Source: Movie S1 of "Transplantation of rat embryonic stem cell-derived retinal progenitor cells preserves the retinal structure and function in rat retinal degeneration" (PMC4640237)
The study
The authors differentiate rat embryonic stem cells (line DA8-16) towards retinal progenitor cells in vitro, then test these cells by transplantation under the retina of RCS rats, a model of inherited retinal degeneration.

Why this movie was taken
It follows the early suspension phase of the differentiation protocol (SFEBq method). Single cells were re-aggregated (5,000 per well) in serum-free medium with 20 % Knockout Serum Replacement and the Wnt inhibitor IWR-1e; Matrigel was added to 1 % on day 0. For imaging, about 30 aggregates were placed, unattached, in a 6-cm low-attachment dish inside a BioStation incubator microscope and photographed from about day 1 to day 8. Single panel, grey-scale phase contrast ("Ph"), 10x objective; no fluorescent marker is shown. One frame every 30 min; the printed clock runs from 0 h to 170 h over 341 frames. A small scale bar at lower left is labelled 10 µm. The printed sample name is "DA-NPC"; the exact subline is not stated.

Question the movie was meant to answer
How do the size, outline and internal appearance of the aggregates change, if at all, during this week of culture?

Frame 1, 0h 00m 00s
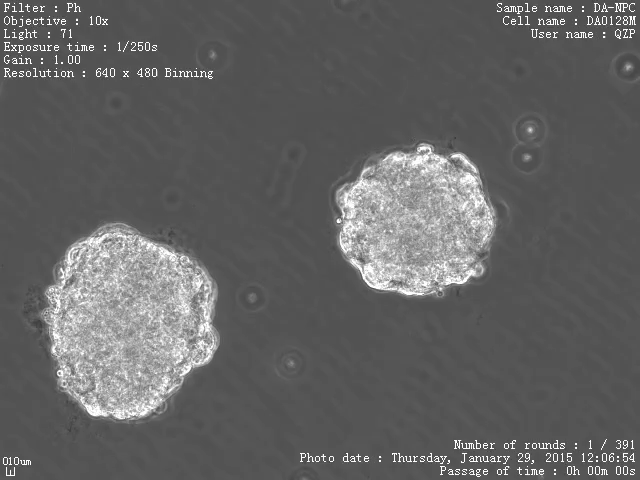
Rat embryonic stem cells have been separated and allowed to re-adhere as floating aggregates, probably through E-cadherin, with no dish surface to spread on. In the SFEBq method, quick aggregation in serum-free medium limits mesoderm- and endoderm-inducing signals, so neural fate is favoured. IWR-1e stabilises Axin and so dampens Wnt/β-catenin signalling, which would otherwise push cells toward caudal fates. Matrigel supplies laminin and other basement-membrane proteins; in mouse and human cultures, such matrix helps outer cells polarise into a continuous neuroepithelium that can later bulge out as optic vesicles. The movie asks whether these rat aggregates grow and reorganise in a similar way.

At about day 1, cells have already cohered into two compact, solid masses, roughly 190 and 225 µm across by the scale bar, which is so short that these could be about 10% too high. Their interiors are evenly granular, with no visible cavity or layering, though the thickness of the tissue would obscure fine structure in phase contrast. The surface is not yet a smooth epithelium: rounded cells and small lobes protrude along both margins, including a distinct bud on the larger aggregate, suggesting incomplete compaction. The few loose bodies nearby are probably unincorporated or dying cells. Phase contrast cannot show whether any cell has left pluripotency.

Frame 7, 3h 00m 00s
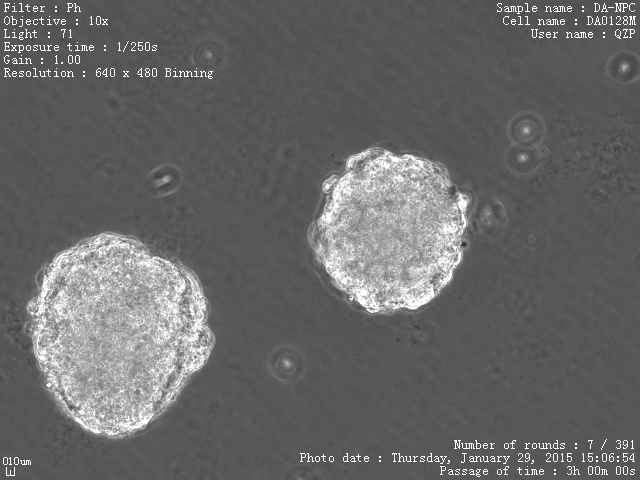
The cells within each aggregate are now bound tightly enough for the mass to move as one body. The smaller aggregate turns roughly 50-60° counterclockwise over three hours while its buds and lobes keep their order around the margin. The larger aggregate keeps its flank bud in place, and loose bodies nearby do not circle. Weak local flow, uneven drag or surface-cell motility could cause the turn, and the frames cannot separate these.

Both masses also look slightly larger in outline, by a few percent in diameter. Continued division probably contributes, but settling or a change in the view presented could too, and no individual divisions can be resolved.

In the larger aggregate, a darker seam increasingly separates a peripheral band from the granular core, mainly along the bud-bearing flank. This may be early sorting of an outer layer, or simply overlapping lobes; it is not evidence of a polarised neuroepithelium. Surface buds persist, so compaction remains incomplete, and no cavity is visible.

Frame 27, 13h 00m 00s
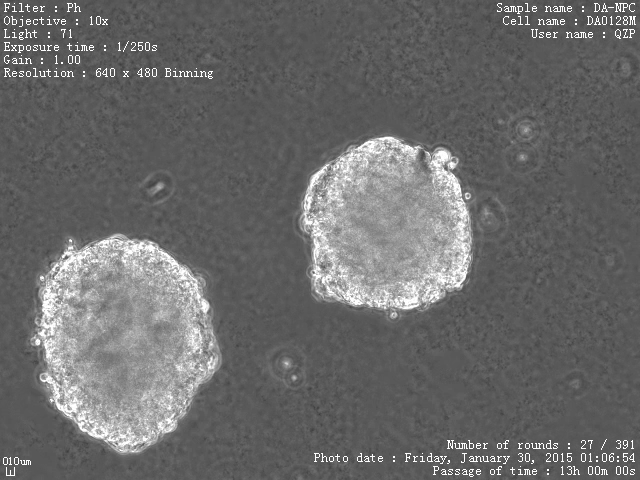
The aggregates are growing while lobed margins become more cohesive. Over ten hours the smaller mass gains about 11% in mean diameter, most of it by about 9h 30m to 12 h. The larger lengthens by about 10% until 11 h with almost no change in width, then shortens slightly. Continued division probably drives this, although settling or tilting could add to it.

Several broad lobes merge into the body and the larger aggregate's flank bud flattens, as expected if adhesion and cortical tension are reducing exposed surface. The earlier seam in that aggregate fades by about 8-10 h, which favours overlapping lobes over a lasting outer layer. Small round bodies still cling to both surfaces, including a cluster beside a notch in the smaller mass. They are probably poorly integrated or extruded, possibly dying, cells.

Both cores gradually turn darker and smoother inside a bright, granular rim. Thicker, more tightly packed tissue could cause this, as could a focus shift, so it shows neither a cavity nor a neuroepithelium. The smaller aggregate turns about another 30° counterclockwise, mostly by 6.5 h, then nearly stops.

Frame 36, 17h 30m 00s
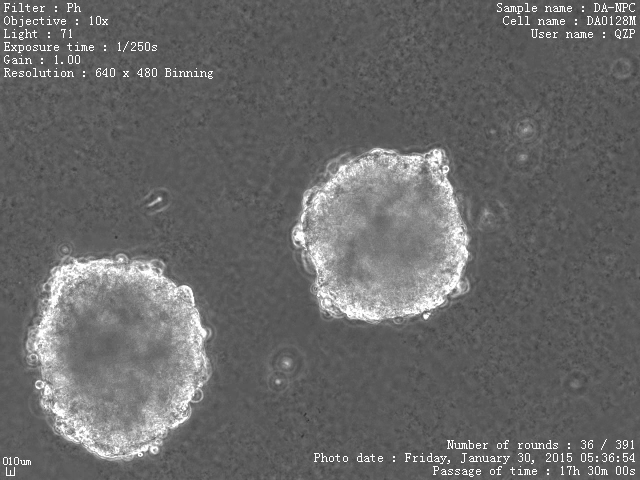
The larger aggregate is rounding up rather than growing. Its long axis shortens by roughly 7% while its width barely changes, as the tapered end broadens and the flank bulge flattens, mostly after 15 h. Tissue surface tension, from cell-cell adhesion and cortical actomyosin, would drive this, but tilting of a floating mass could mimic it. The lengthening I attributed mainly to division may likewise have been partly orientation.

The surface cells remain unsettled: more small rounded profiles line both margins by 17 h 30 min, so broad lobes are merging without a smooth epithelium forming. These could be mitotic, blebbing or extruded cells. A few small bodies move off the larger aggregate's shoulder around 14 h 30 min to 15 h, fitting shedding of loosely attached, perhaps dying cells. In the smaller aggregate, the notch becomes shallow and its adjoining cluster becomes a blunt corner, with little net growth.

Both cores darken further, patchily, with no sharp-edged cavity.

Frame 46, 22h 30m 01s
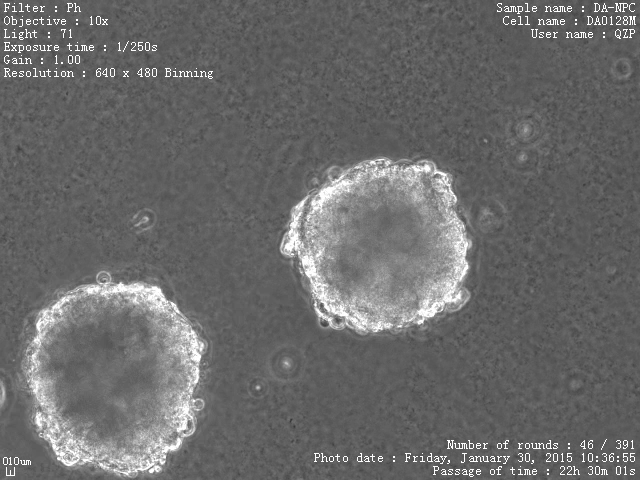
The larger aggregate keeps rounding up with little net growth: its long axis shortens by about another 4% while its width changes little, and its angular shoulder and a small bud beside it are absorbed into a smoother arc. This steady trend fits continued surface-tension-driven compaction, though slow tilting is still possible. Incorporation is selective, because one round cell on the upper margin persists throughout and by 22h 30m stands almost clear of the tissue, probably being extruded or only weakly attached.

The smaller aggregate's pointed corner holds until about 20 h, then spreads into a low, lobed shoulder. On the opposite flank its cell cluster enlarges, and by 22h 30m a cellular band lies outside a dark seam. This could be a sheet of loosely joined surface cells or a lobe turning into view; being local, it is not a continuous epithelium.

The larger core darkens further in patches with soft edges, consistent with denser tissue but also with focus, and still no distinct cavity is visible.

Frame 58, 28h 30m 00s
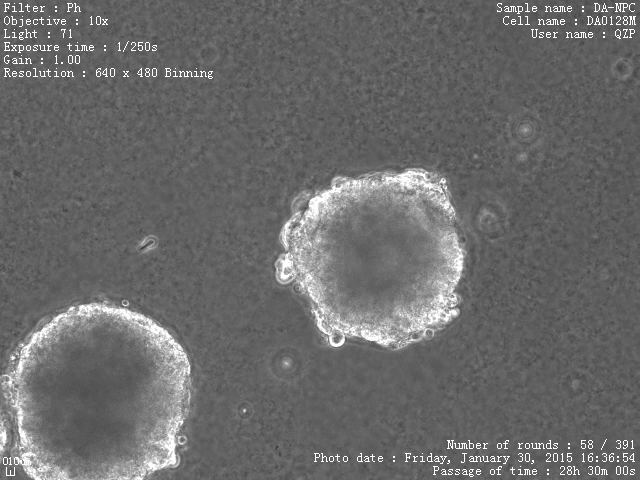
The larger aggregate is smoothing its surface: along its upper margin, separate bumps give way to a nearly continuous rim by 28h 30m, while its width barely changes. Outer cells are probably tightening their junctions and flattening under cortical tension, perhaps helped by Matrigel laminin, but polarity cannot be seen and rolling could present a smoother face. Its lower flank stays lobed. The lone round cell is gone by 23h 30m, with only a much smaller body left near that spot, so it may have detached, shrunk or turned out of view. Small round bodies collect on the outer-left flank from about 24h 30m, fitting continued shedding of dying or loose cells.

The smaller aggregate lags, keeping protruding cells and a blunt corner. Its flank seam fades within hours, favouring a transient lobe over a layer.

Dark patches in both cores merge into broader, soft-edged zones, probably denser, thicker tissue; focus could contribute, and no cavity is evident. Another cell mass nears the larger aggregate, but fusion is not visible.

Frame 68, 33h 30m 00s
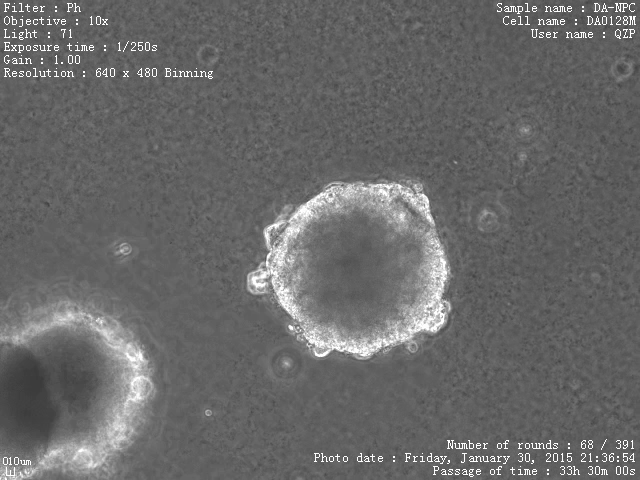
The larger aggregate now appears to overlap the neighbouring cell mass. Both masses float freely, so drift could bring them together, and touching surfaces could later adhere through cadherins and fuse. After 32h 30m, the larger aggregate shifts outward and blurs, probably because it is lifted or tilted, and a sharp-edged, much darker zone crosses it. Light passing through two thick tissues would produce that zone, so it is not a cavity, and fusion is not shown. Its outline had turned angular by 30h and round again by 31h, more likely rolling than lasting reshaping. Pale, thin-walled spheres appear on its margin from about 29h 30m to 31h, possibly swollen or dying cells.

The smaller aggregate catches up in rounding, with almost no net growth, as its lower margin and opposite flanks become more even, consistent with continued compaction. Integration remains uneven: one flank bud protrudes further from about 31h, and a short dark cleft sets off the blunt corner, probably a fold or partly joined lobe rather than layering.

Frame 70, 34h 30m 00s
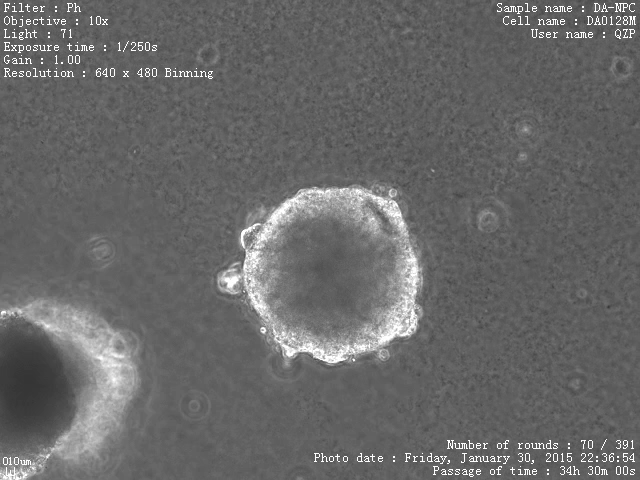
The neighbouring cell mass and the larger aggregate are now stacked more deeply, without visible fusion. The neighbour's sharply focused, granular edge advances across the larger aggregate, whose own rim blurs further, placing the two at different heights. The darkened zone expands with that advancing edge, supporting light passing through two overlapping tissues rather than a cavity forming. Cadherin adhesion where they touch is possible but cannot be seen.

The smaller aggregate drifts toward this pair by about 15% of its diameter, mostly after 34h, with almost no rotation or growth. Two nearby loose bodies shift the same way while others stay put, so weak local flow is more likely than active migration.

Its tissue holds together, but surface integration stays incomplete. The outermost flank bud remains attached by a narrow contact, while the lobed cluster on the opposite lower flank lies slightly flatter. The cleft by the blunt corner persists, so it is more than a momentary lobe overlap, but it remains local and gives no evidence of a continuous epithelial layer.

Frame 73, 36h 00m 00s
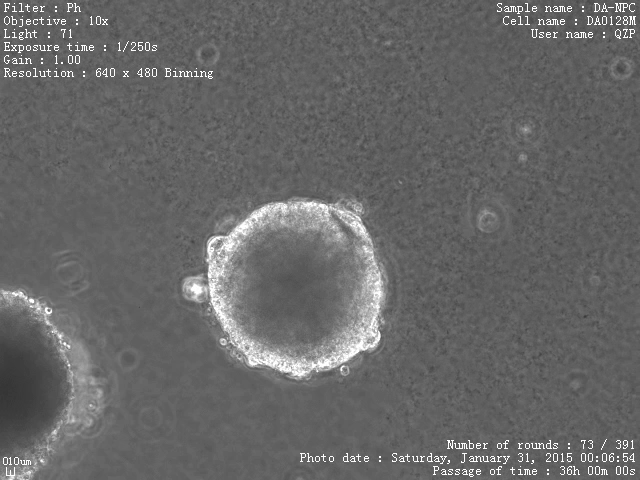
The smaller aggregate is still smoothing its surface without net growth, its width staying within about 2%. The broader flank bud becomes flatter and more continuous with the main mass, the lobed cluster opposite shrinks to a compact bump, and the blunt corner rounds as its cleft narrows. Surface tension could pull these partly joined lobes in, though a slight tilt could also flatten them. The cleft's narrowing favours a closing fold over a separating layer. The outermost bud remains on its narrow contact, so incorporation is still selective.

The aggregate drifts another 20% or so of its diameter toward the neighbouring mass with little rotation. The larger aggregate's blurred rim moves the same way by a similar distance, as do two nearby loose bodies, while distant ones stay still. Local flow therefore remains likelier than migration. Because the larger aggregate slides behind the neighbour's nearly stationary edge, the two are not firmly fused here. Small round cells along the neighbour's margin suggest that it, too, carries loosely attached cells.

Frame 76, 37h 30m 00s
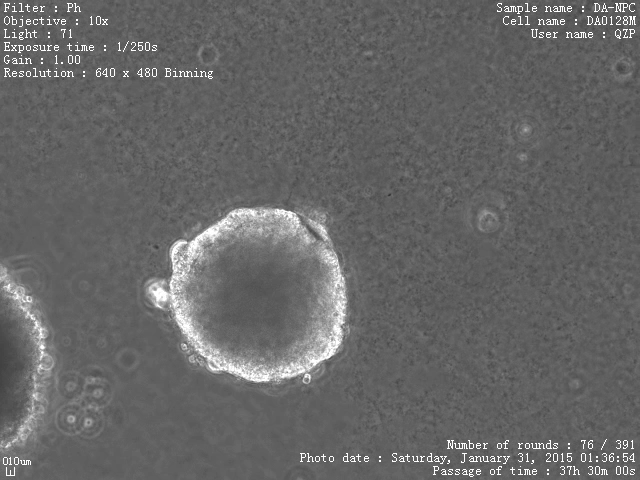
The smaller aggregate is still remodelling its surface locally, with no net growth: its width stays near-constant. The compact bump on its lower flank sinks into a nearly even margin by 37h, consistent with surface tension drawing loosely joined cells in. Elsewhere, the upper margin becomes flatter and more angular and the broader flank bud stands out again, so smoothing is neither uniform nor one-way; a slight tilt could contribute. The cleft beside the blunt corner turns darker and sharper by 37h, weakening my earlier reading that it was closing. It is still probably a local fold or partly joined lobe. The outermost bud keeps its narrow attachment.

The aggregate drifts about another 20% of its diameter, slowing after 37h, and the neighbouring mass now moves the same way. The larger aggregate's blurred rim disappears behind that neighbour, leaving fusion unresolved. A group of four rounded bodies lags behind, probably loose or shed cells at another height.

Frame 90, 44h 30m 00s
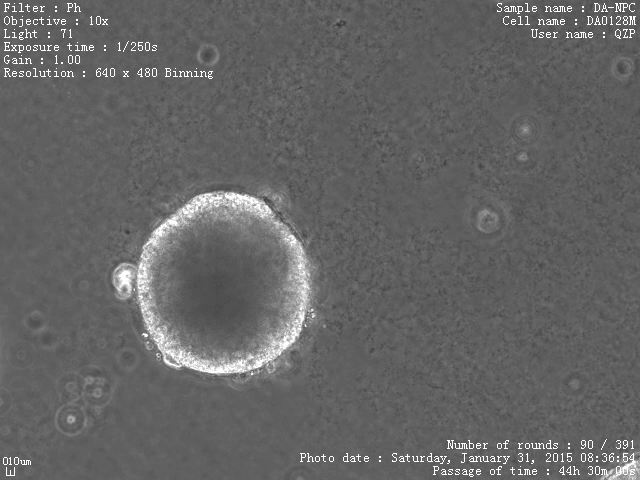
The smaller aggregate is completing much of its rounding: its angular margin becomes a nearly continuous curve with an even granular rim, while its width stays within about 2% and its height rises only about 4%. Cell-cell adhesion and cortical actomyosin tension probably keep pulling surface irregularities in. The lower corner is smoothed by 42h, and a blunt peak that sharpens then at the upper margin is rounded off by 44h 30m.

The broader flank bud is gone from the margin by 41h. A pale, blurred body lies just outside that site from 40h to 42h, so it may have been absorbed, shed or rolled out of focus. The cleft persists but thins and now hugs the outer margin as the blunt corner flattens, favouring a fold or poorly joined lobe. The outermost bud still sits on a narrow contact, and small bodies gather on the lower flanks, fitting continued extrusion or death. The even rim could be thinner edge tissue, so neither an epithelium nor a cavity is shown. The neighbour drifts away by 41h, leaving fusion untested.

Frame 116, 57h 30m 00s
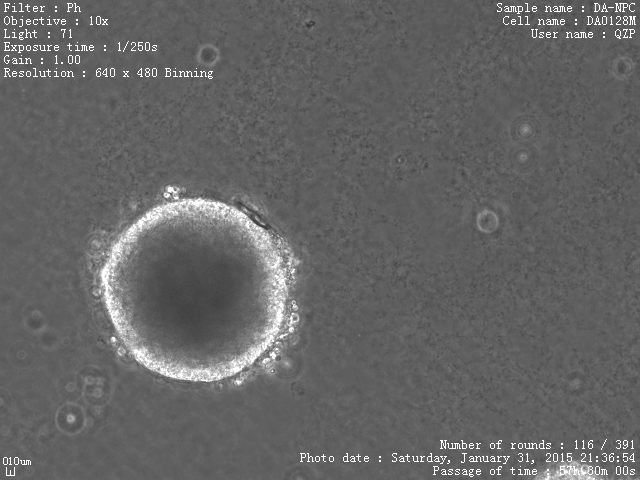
The smaller aggregate takes in its last large bud. The bud, on its narrow neck at 44h 30m, rounds up by 46h 30m, broadens its contact by 49h and is only a low bump by 51h, nearly flush now. The cleft stays at the same place on the margin, so true incorporation is likelier than rolling out of view. Spreading cell-cell contacts, pulled in by surface tension, would produce this sequence.

The aggregate's width rises about 7% with almost no change in height, making it nearly circular. That fits rounding plus some added cells or division, though flattening or tilt could contribute.

Meanwhile, small round bodies multiply along the lower flank facing away from the bud, especially after 51h, and a cluster appears on the upper margin by 57h 30m. They are probably extruded or dying cells held on the surface, perhaps by matrix. The cleft reopens into a dark-edged lens from about 53h, weakening the closing-fold reading; a lifting sheet of cells or matrix is possible. The core darkens without a distinct cavity.

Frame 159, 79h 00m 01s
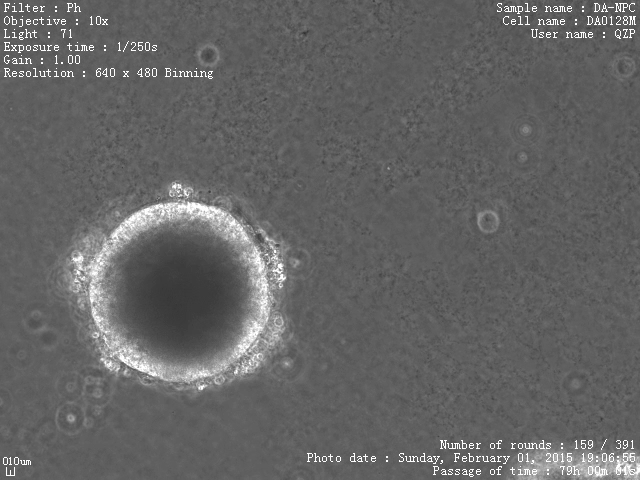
The aggregate now holds a smooth, nearly spherical boundary while cells accumulate outside it, with no net growth in outline: its diameter stays within about 2%. Division in the main mass may be balanced by cell loss, or the tissue may be thickening in depth, which an outline cannot show; neither rate can be measured here.

The upper cluster persists, a row of round cells stands off the opposite flank by 68h, and the lower margin gathers many more from about 72h, forming a patchy collar by 79h. These cells are probably extruded and often dying. Several sit just beyond a visible gap yet stay with the aggregate as it drifts by about 9% of its diameter, so a transparent matrix coat, perhaps Matrigel-derived, may hold them.

The cleft stretches into a thin band outside the smooth rim and then becomes obscured by round cells, favouring a loose sheet of cells or matrix over my earlier fold.

The core darkens further and its opaque zone widens by roughly 40% inside the unchanged outline, with a soft edge. Denser or deeper tissue, or internal death, could explain this; no cavity or layered neuroepithelium is visible.

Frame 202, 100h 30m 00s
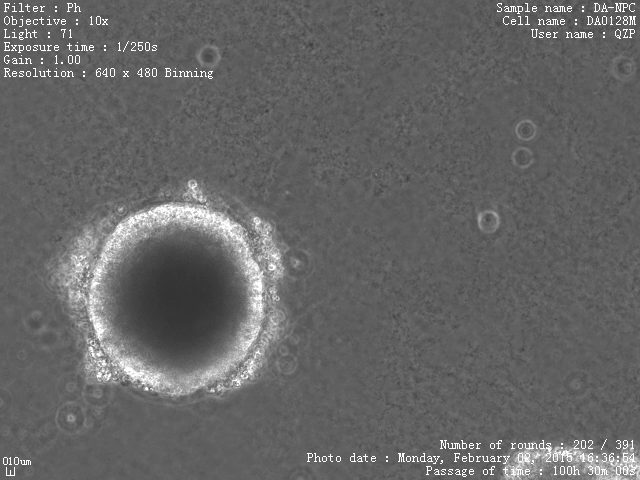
The aggregate keeps its cohesive, rounded form while more cells collect in the loose coat around it, with little evidence of net growth. Its lower pole bulges by about 86h, beside a locally flattened margin, and is smoother again by 100h 30m. The body ends about 5% taller and 3% narrower, so slight reshaping, tilt or a small focus change explains this better than expansion. Division may still be offset by cell loss.

The flank cluster facing away from the former cleft spreads into a broad, hazy cloud, and the lower collar gathers into a clump, fitting continued extrusion and probably death. The upper cluster thins to a tapering tuft with one round cell at its tip from about 90h. On the former cleft's side, the row of cells stands off the rim across a persistent gap, further supporting a loose sheet or matrix coat.

The dark core stays soft-edged inside an even granular rim, so neither cavitation, neuroepithelial layering nor vesicle outgrowth is evident.

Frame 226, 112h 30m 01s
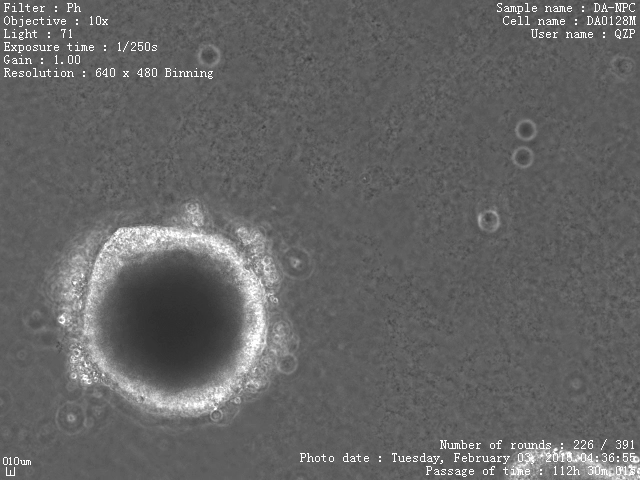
The aggregate is losing its near-spherical form by local reshaping, with little overall growth: its width rises by about 3-4% while its height falls by about as much, so its mean diameter changes by only about 1%. A faint flattening at 104h 30m largely evens out by 106h 30m, but from about 107h 30m to 108h 30m a shoulder develops on the upper flank and sharpens into a blunt corner between two flatter faces by 112h 30m. The paler rim widens there while the dark core stays rounded, so peripheral tissue appears to project locally. Uneven proliferation, changing cortical tension or a pull from attached matrix could do this. In mouse and human SFEBq cultures, neuroepithelium begins to evaginate at comparable or later stages, but this corner shows no lumen or layered wall, and rolling could also expose it.

The aggregate also shifts by about 10% of its diameter toward its lower pole. The upper tuft follows, becoming shorter and hazier, while the lower-flank clump beside the cloud barely moves, so the coat is only partly coupled to the tissue. Fewer loose cells now line the lower pole, probably displaced or shed.

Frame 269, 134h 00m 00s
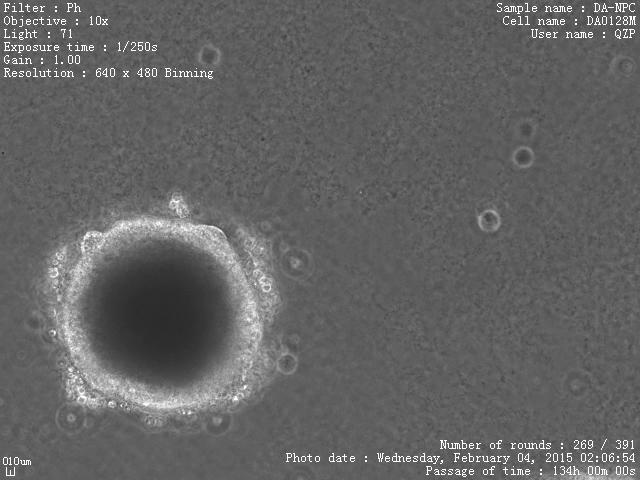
The aggregate is adding tissue, probably by division, and starting to push out small, discrete surface buds. Its mean diameter rises by about 7%: width gains about 8-9%, mostly before 124h, and height peaks about 8% higher at 124-127h before settling about 4% above its start. Growth in both directions makes flattening alone unlikely, and this is more outward spread than in previous days.

The blunt corner at 112h 30m softens by 116h, so it was a transient deformation. A shoulder re-forms on that upper flank by about 124-127h, and by 130h 30m a small bud stands out there, rounding into a granular knob by 134h. A second, low, smooth-edged bulge then appears on the opposite shoulder. Local proliferation, weakened cortical tension or cell extrusion could produce such buds. They may be early evaginations, but at roughly 20-35 µm across, with no visible lumen or layered wall, they are not identifiable optic vesicles.

The expanding flank closes much of the gap to the loose cells, whose hazy cloud narrows into a row, and the upper tuft shrinks to a few round cells. The dark core still shows no cavity.

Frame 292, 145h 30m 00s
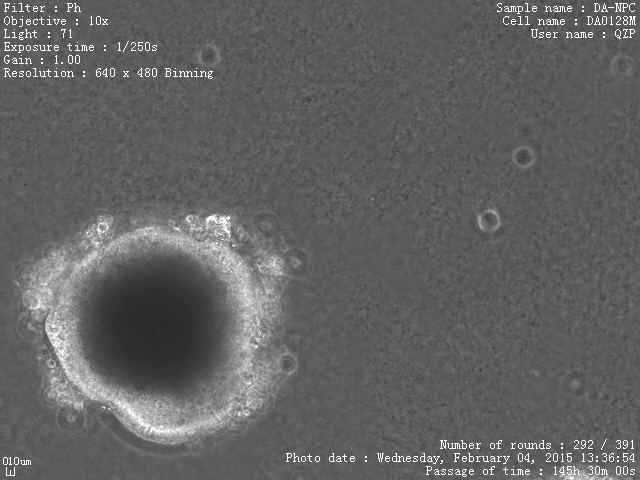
The aggregate is beginning to reshape on a larger scale, pushing out broad, smooth lobes while it sheds the small buds. The lower pole starts to extend by about 138h, and by 140-141h 30m a shallow indentation separates it from a second bulge on the flank. By 145h 30m the indentation is a clear notch. The body is about 10% larger in both height and width, so net growth is now likelier than earlier, though tilt could contribute. The lower lobe is pale and granular and the dark core stays rounded, so the expansion is mainly peripheral. Local proliferation and epithelial bending could drive it, as in early optic-vesicle evagination in mouse and human SFEBq cultures, but no lumen or layered wall is resolved.

The two upper buds behave differently: they swell until 138h, then break into ragged clusters of round bodies. That corrects my suggestion of early evagination and fits extrusion or death. Loose cells gather outside the notch and upper flanks, leaving the lower lobe's edge largely bare.

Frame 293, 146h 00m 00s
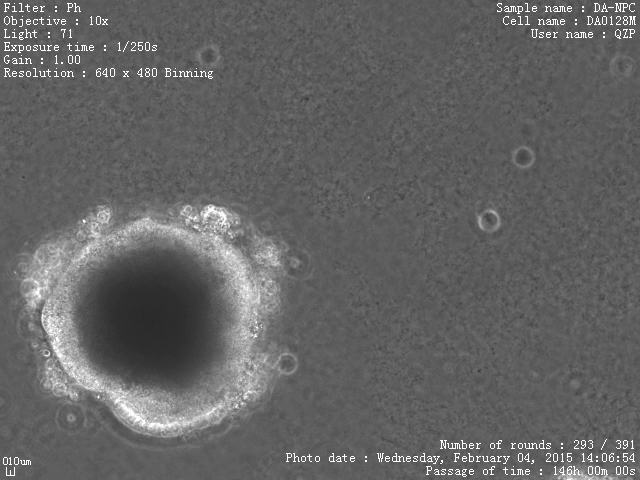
The aggregate holds its new lobed shape rather than extending it further. Its height stays within about 1%, and the notch between the lower lobe and the flank bulge persists while the body drifts about 4% of its diameter toward its upper pole. Keeping this outline during the move makes a passing deformation less likely, but half an hour is too short to judge growth. The clumps of round cells on the flanks and upper margin shift with the tissue, while two separate round bodies nearby stay put, so this part of the coat is still coupled to the aggregate, probably by matrix or weak adhesion.

In the lower lobe, a bright band now follows the margin more distinctly, with paler granular tissue between it and the dark core. This might be an early sign of a denser outer layer, but a curved edge or slight refocusing could produce it, and no lumen is visible. The upper margin forms a faint peak, too small to interpret yet.

